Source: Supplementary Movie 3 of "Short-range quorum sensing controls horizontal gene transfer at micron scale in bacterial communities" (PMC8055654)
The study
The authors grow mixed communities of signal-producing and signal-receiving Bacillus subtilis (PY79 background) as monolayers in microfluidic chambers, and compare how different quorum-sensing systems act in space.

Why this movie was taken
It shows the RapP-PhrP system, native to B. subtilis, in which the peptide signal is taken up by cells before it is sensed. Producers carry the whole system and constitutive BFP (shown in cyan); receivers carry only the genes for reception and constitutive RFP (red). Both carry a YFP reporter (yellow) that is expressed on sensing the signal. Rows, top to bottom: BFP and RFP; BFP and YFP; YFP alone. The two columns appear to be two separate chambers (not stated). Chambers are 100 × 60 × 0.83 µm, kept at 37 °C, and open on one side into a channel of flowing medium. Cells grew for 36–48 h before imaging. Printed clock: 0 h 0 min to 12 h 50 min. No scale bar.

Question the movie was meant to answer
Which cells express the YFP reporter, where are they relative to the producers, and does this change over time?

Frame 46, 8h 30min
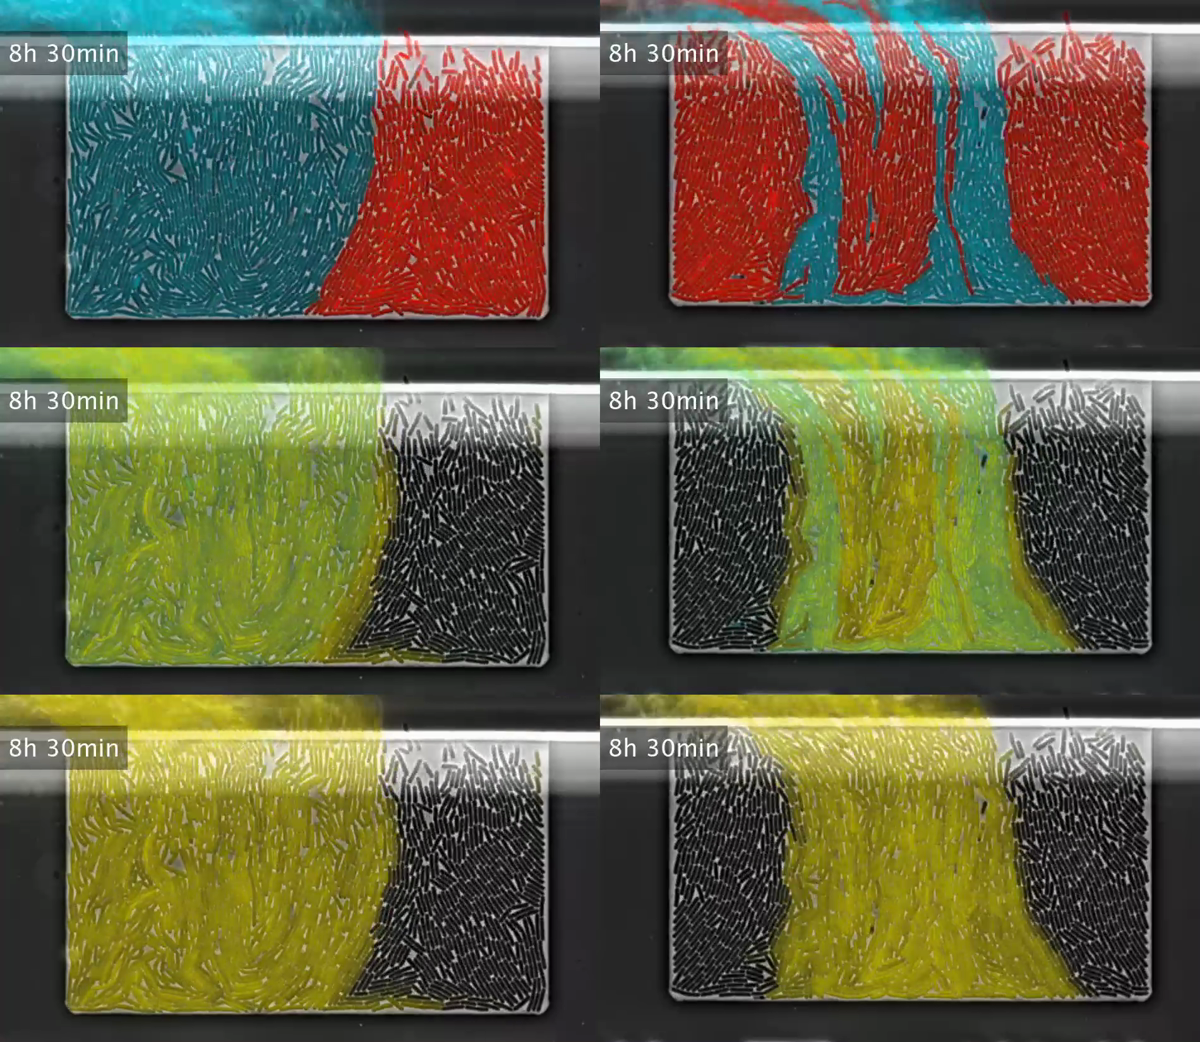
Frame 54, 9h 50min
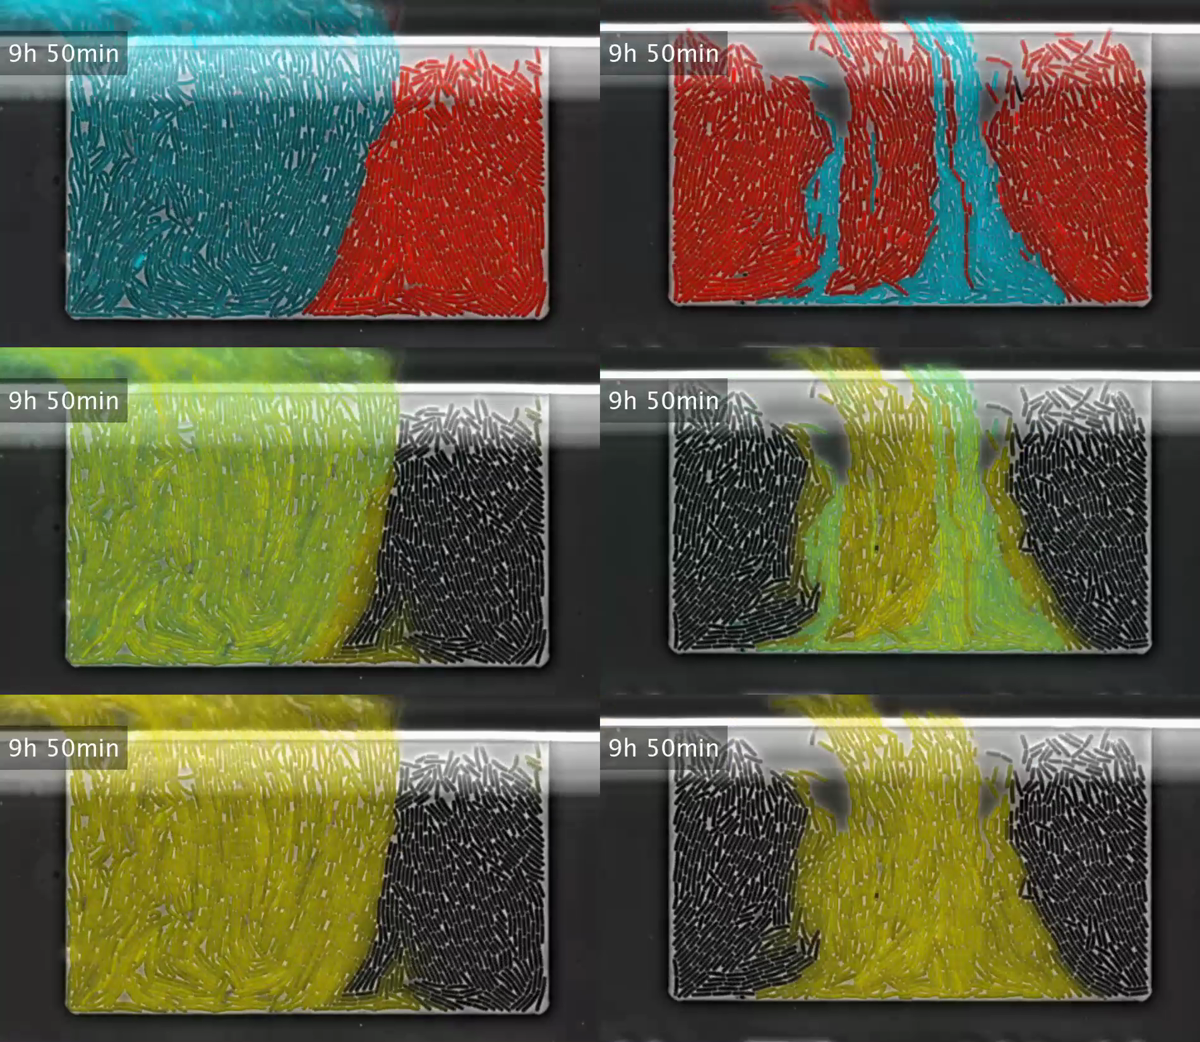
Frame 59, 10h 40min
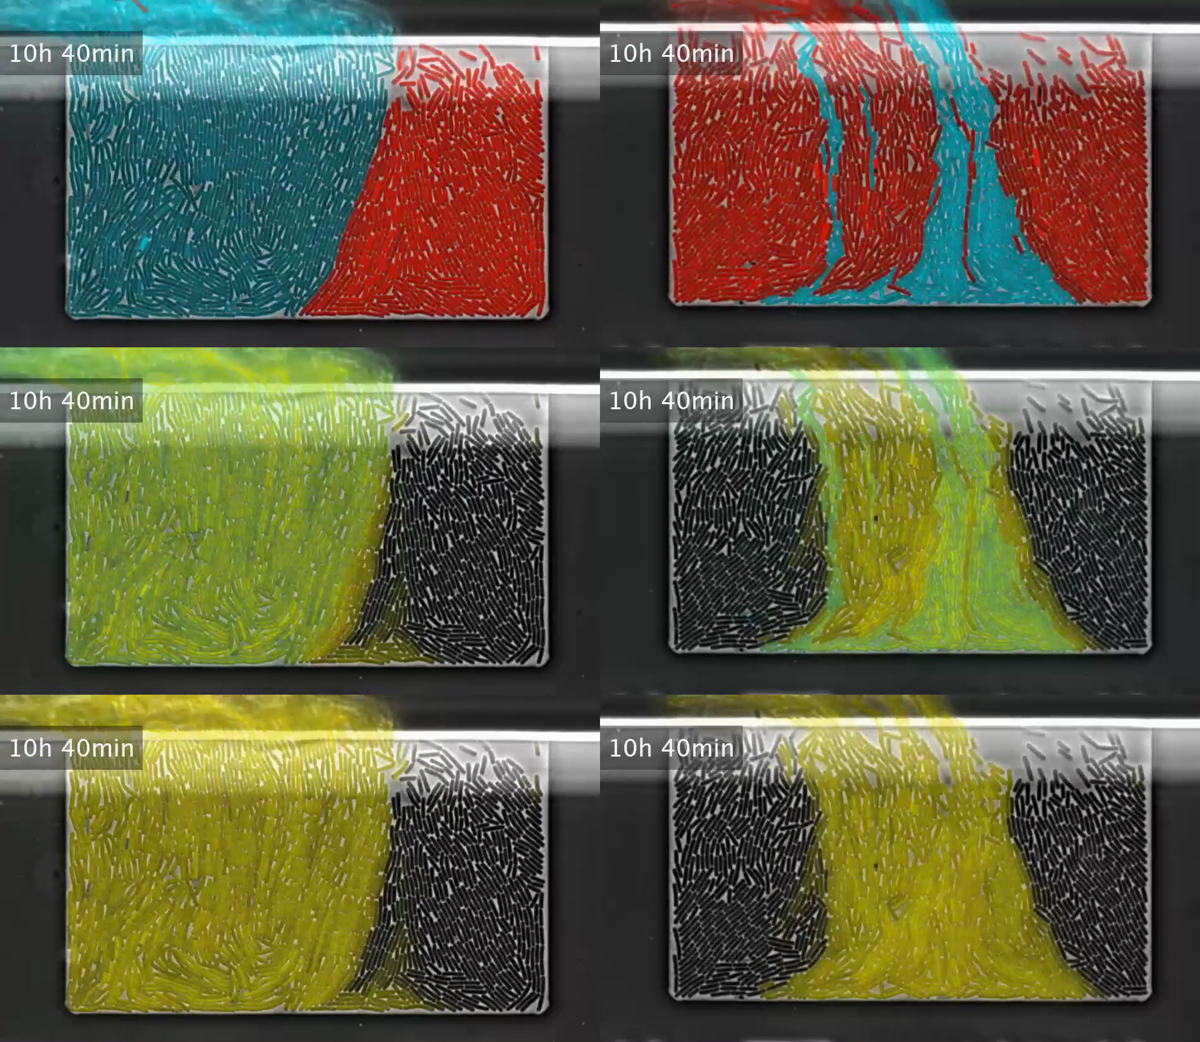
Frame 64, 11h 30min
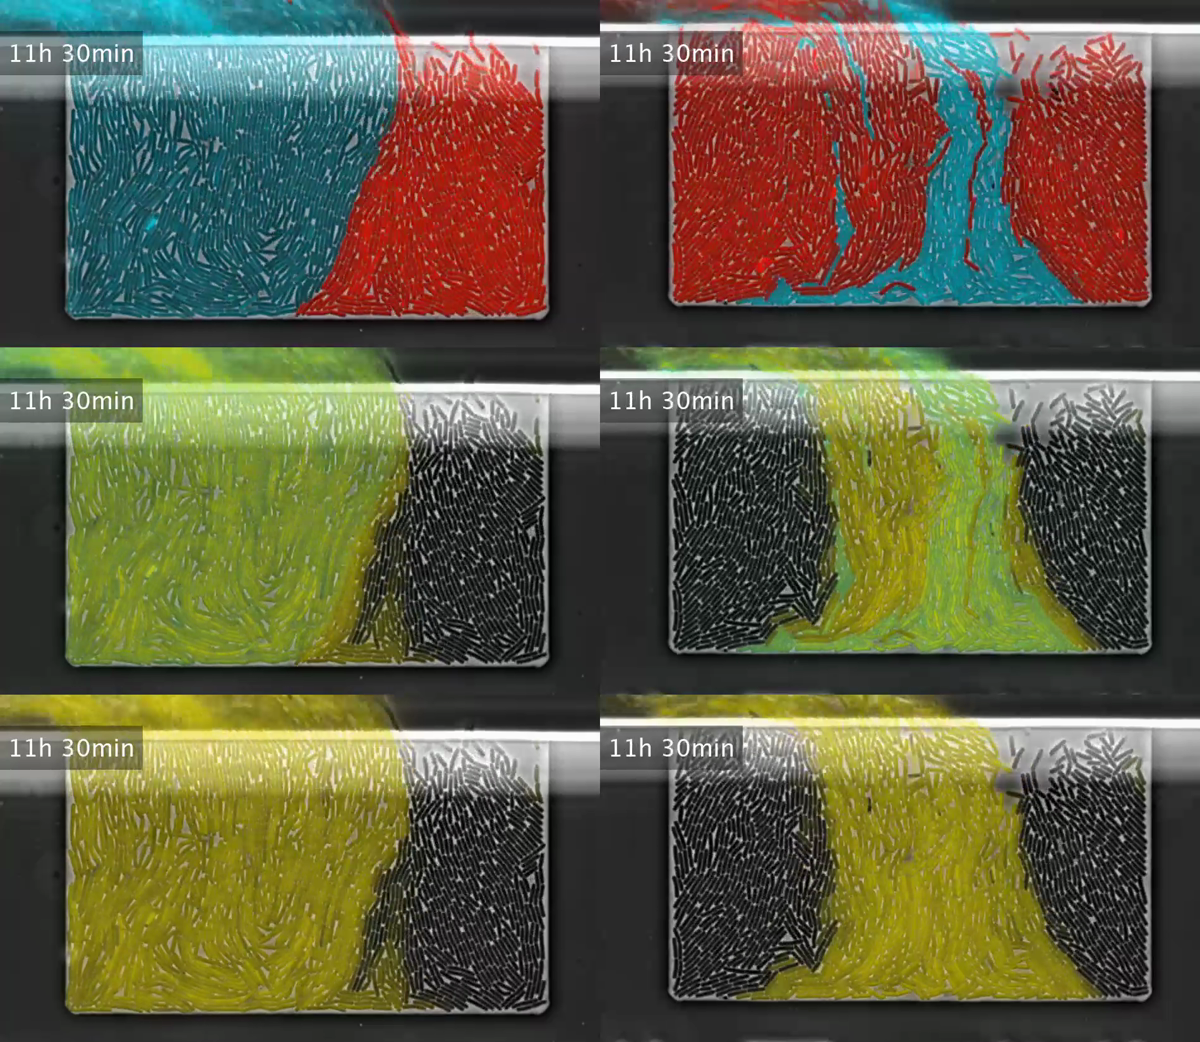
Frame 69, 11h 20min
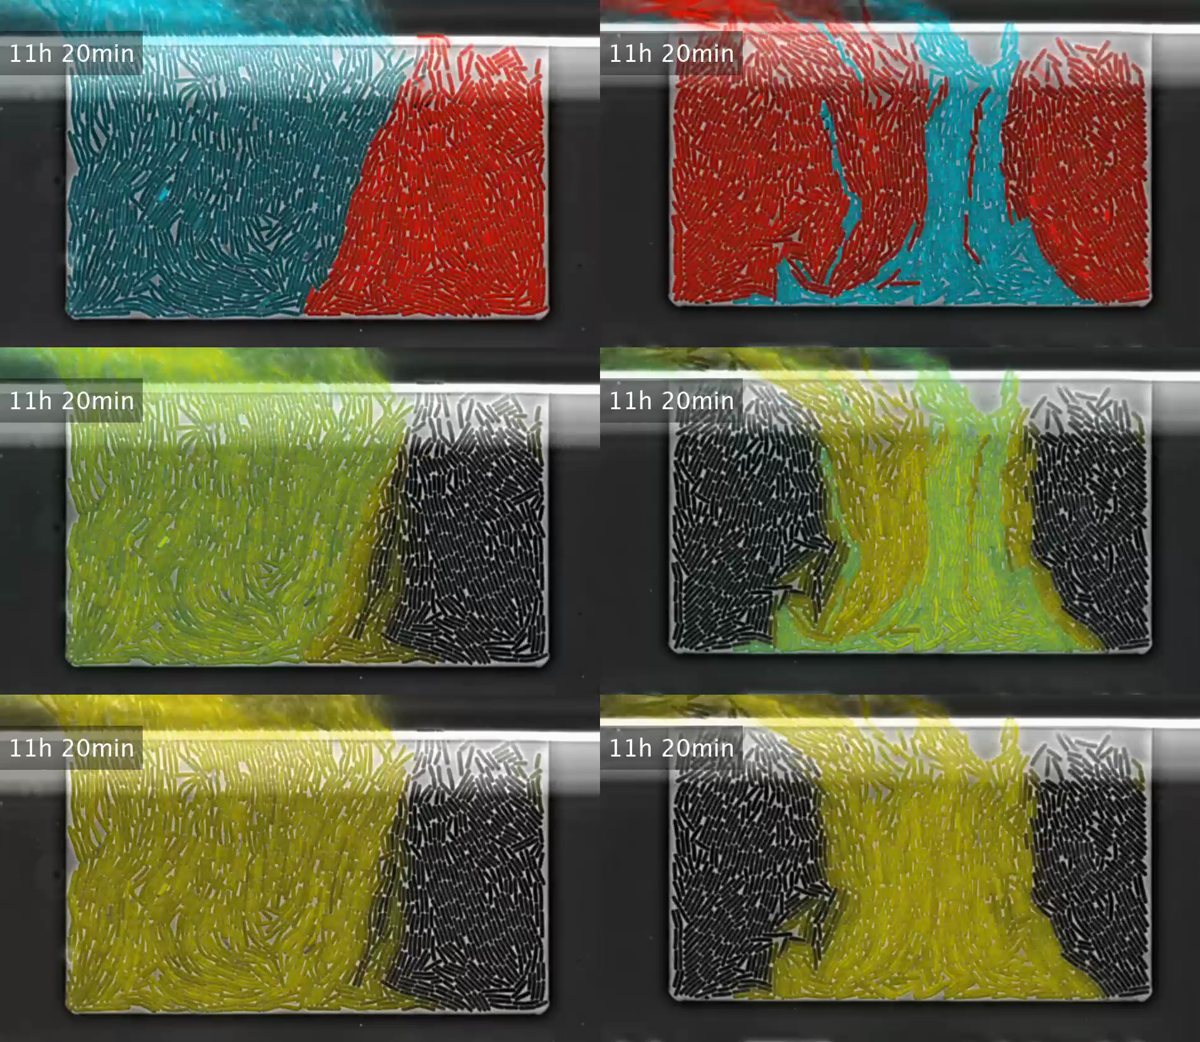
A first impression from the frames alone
The receiver block stays uniformly bright along its path to the mouth, which growth dilution of inherited YFP should not allow. Seen: receivers merge into a block roughly 15-20 µm wide that looks about equally bright near the back wall and at the exit, even after the producers on one side shrink to remnants (frames 63-72). Producers also lie along the back wall beneath part of it, so its cells may start out next to a source. Established: in a column expanding toward one exit, transport and dilution share the same growth rate, so YFP with no further synthesis should fall roughly as starting distance divided by current distance from the wall, several-fold along the chamber. Inference: the flat brightness argues for synthesis throughout the block, at distances where one-sided rims elsewhere are dark. Possible causes are PhrP summed from several sides, fewer net peptide sinks, or an on-state that is easier to keep than to start. Saturated display scaling could hide a decline.

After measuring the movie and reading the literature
Enclosed receivers keep making reporter while growing outward
In one chamber, receiver bacteria enclosed by signal producers stayed about as bright as the producers while growth pushed them some 36 µm outward, so they were probably still making the reporter; why is untested.

Three tests that the cause needs were not possible: raw YFP, photobleaching, and a test of block cells for memory or mutation. The cause is therefore open, and everything below concerns one block in one chamber.

Growth pushes cells towards the chamber's single opening, so a cell that stops making YFP should dim as it travels. The first reader saw a receiver block, lying between producer streams, that does not dim. From about 6 to 36 µm from the back wall this holds in the clearest frames (112-122 display units, frames 40 and 46; frames 54 and 63 are more uneven). Nearer the mouth it does not: brightness falls at close to the dilution rate. Producers fall there too and the image has a bright band, so that stretch is undecided. The block's centre, 8-11 µm from producers, is as bright as its edge, while one-sided rims in the same frames are nearly dark at 9 µm; rims are wider at other times.

Outward speed rises linearly with distance from the wall, doubling in about two hours. Over one hour of flow, 5 of 5 block distance bins change by -0.01 to -0.05 in log brightness, against about -0.35 without synthesis. Fading near the expected rate is found in 2 of 11 outer bins, so the method can detect it; but the other outer bins fade less, and bright receivers 6-12 µm left of the producers hardly fade. A fading wedge is visible in the left chamber. Cells fully on at 8 µm and then silent should be near 22% at 36 µm; the block is at 90-94%. Hard clipping is unlikely, compression is not excluded. Continued synthesis is the best reading.

Summed PhrP above a saturable threshold could cause this. A memoryless model does so only with a steep response and a decay length of 10-15 µm, after being fitted to the block itself. Fitted to rims alone it fails, and the paper's values give 0.69 where 0.97 is seen. Memory fits somewhat better, with an extra parameter and with masks that lose thin producer strands. Unequal uptake and an always-on lineage were not tested.

The paper reports saturation beside producers and restricts analysis to two-region images, typically the back third. Its Supplementary Figs 10 and 11 were read only as captions. Movie 2 shows brighter enclosed receivers without the plateau; Movie 5 shows enclosed blocks not filled by signal. Neither uses RapP-PhrP.

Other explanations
(1) Dilution of YFP with no synthesis, about 5%: cells fully on at 8 µm should be near 0.22 at 36 µm, observed about 0.9-0.94 (the 0.22 is arithmetic). The 0.06-0.12 simulated in a check lets receivers make no YFP at all, so it is too strict a null. Dilution is not excluded beyond 36 µm.
(2) An on state easier to keep than to start, about 15%. For: joint squared error 0.046-0.053 with memory against 0.067 without, and late left receivers 0.89 against 0.67-0.88 with memory and 0.56-0.74 without. Against: an extra parameter; thin producer remnants are broken up in the masks, so those distances are overstated and their signal understated; bright left-chamber receivers away from producers fade.
(3) Always-on or phrP-gaining receiver lineage, about 7%: not tested genetically; no sharp clonal edge.
(4) Unequal or saturated uptake, or unequal production, about 15%: not tested; the supplement argues that Opp is not saturated (heading only).
(5) Display compression or clipping, about 10%: hard clipping argued against, raw data not seen.
(6) Unseen producers: not tested. Percentages overlap.

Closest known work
PMC8055654 (source; opened in part, the only paper opened): same movie and strains. Same: short range, saturated response beside producers, and possible growth-history effects in small producer clusters. Left as new: enclosed receivers stay at producer level 8-11 µm from producers and do not fade along 6-36 µm of flow, in one chamber; and the published length and Hill value do not reproduce this in my simple model.
Not opened, judged from search openings only: PMC12505975 (population bistability in P. aeruginosa quorum sensing; differs in organism and setting), PMC4510612 (sender and receiver B. subtilis in biofilm; differs in question), PMC7500354 (model of quorum sensing among aggregates under flow; fluid flow, no receivers' data). Four searches are too few to claim absence from print.

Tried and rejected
Rim-only model fits fail on the block (0.15-0.35 against 0.97) and were followed by joint fits, which lose independence. The inheritance-only simulation was too strict and is no longer used as the main null. Edge sharpness as a lineage test: left-edge widths 4.2-6.0 µm late, right 2.7-4.2 µm, no sharp clonal border. Mouth boundary condition mattered little. My first report said the block holds to the mouth and that outer receivers fade generally; both are narrowed here.

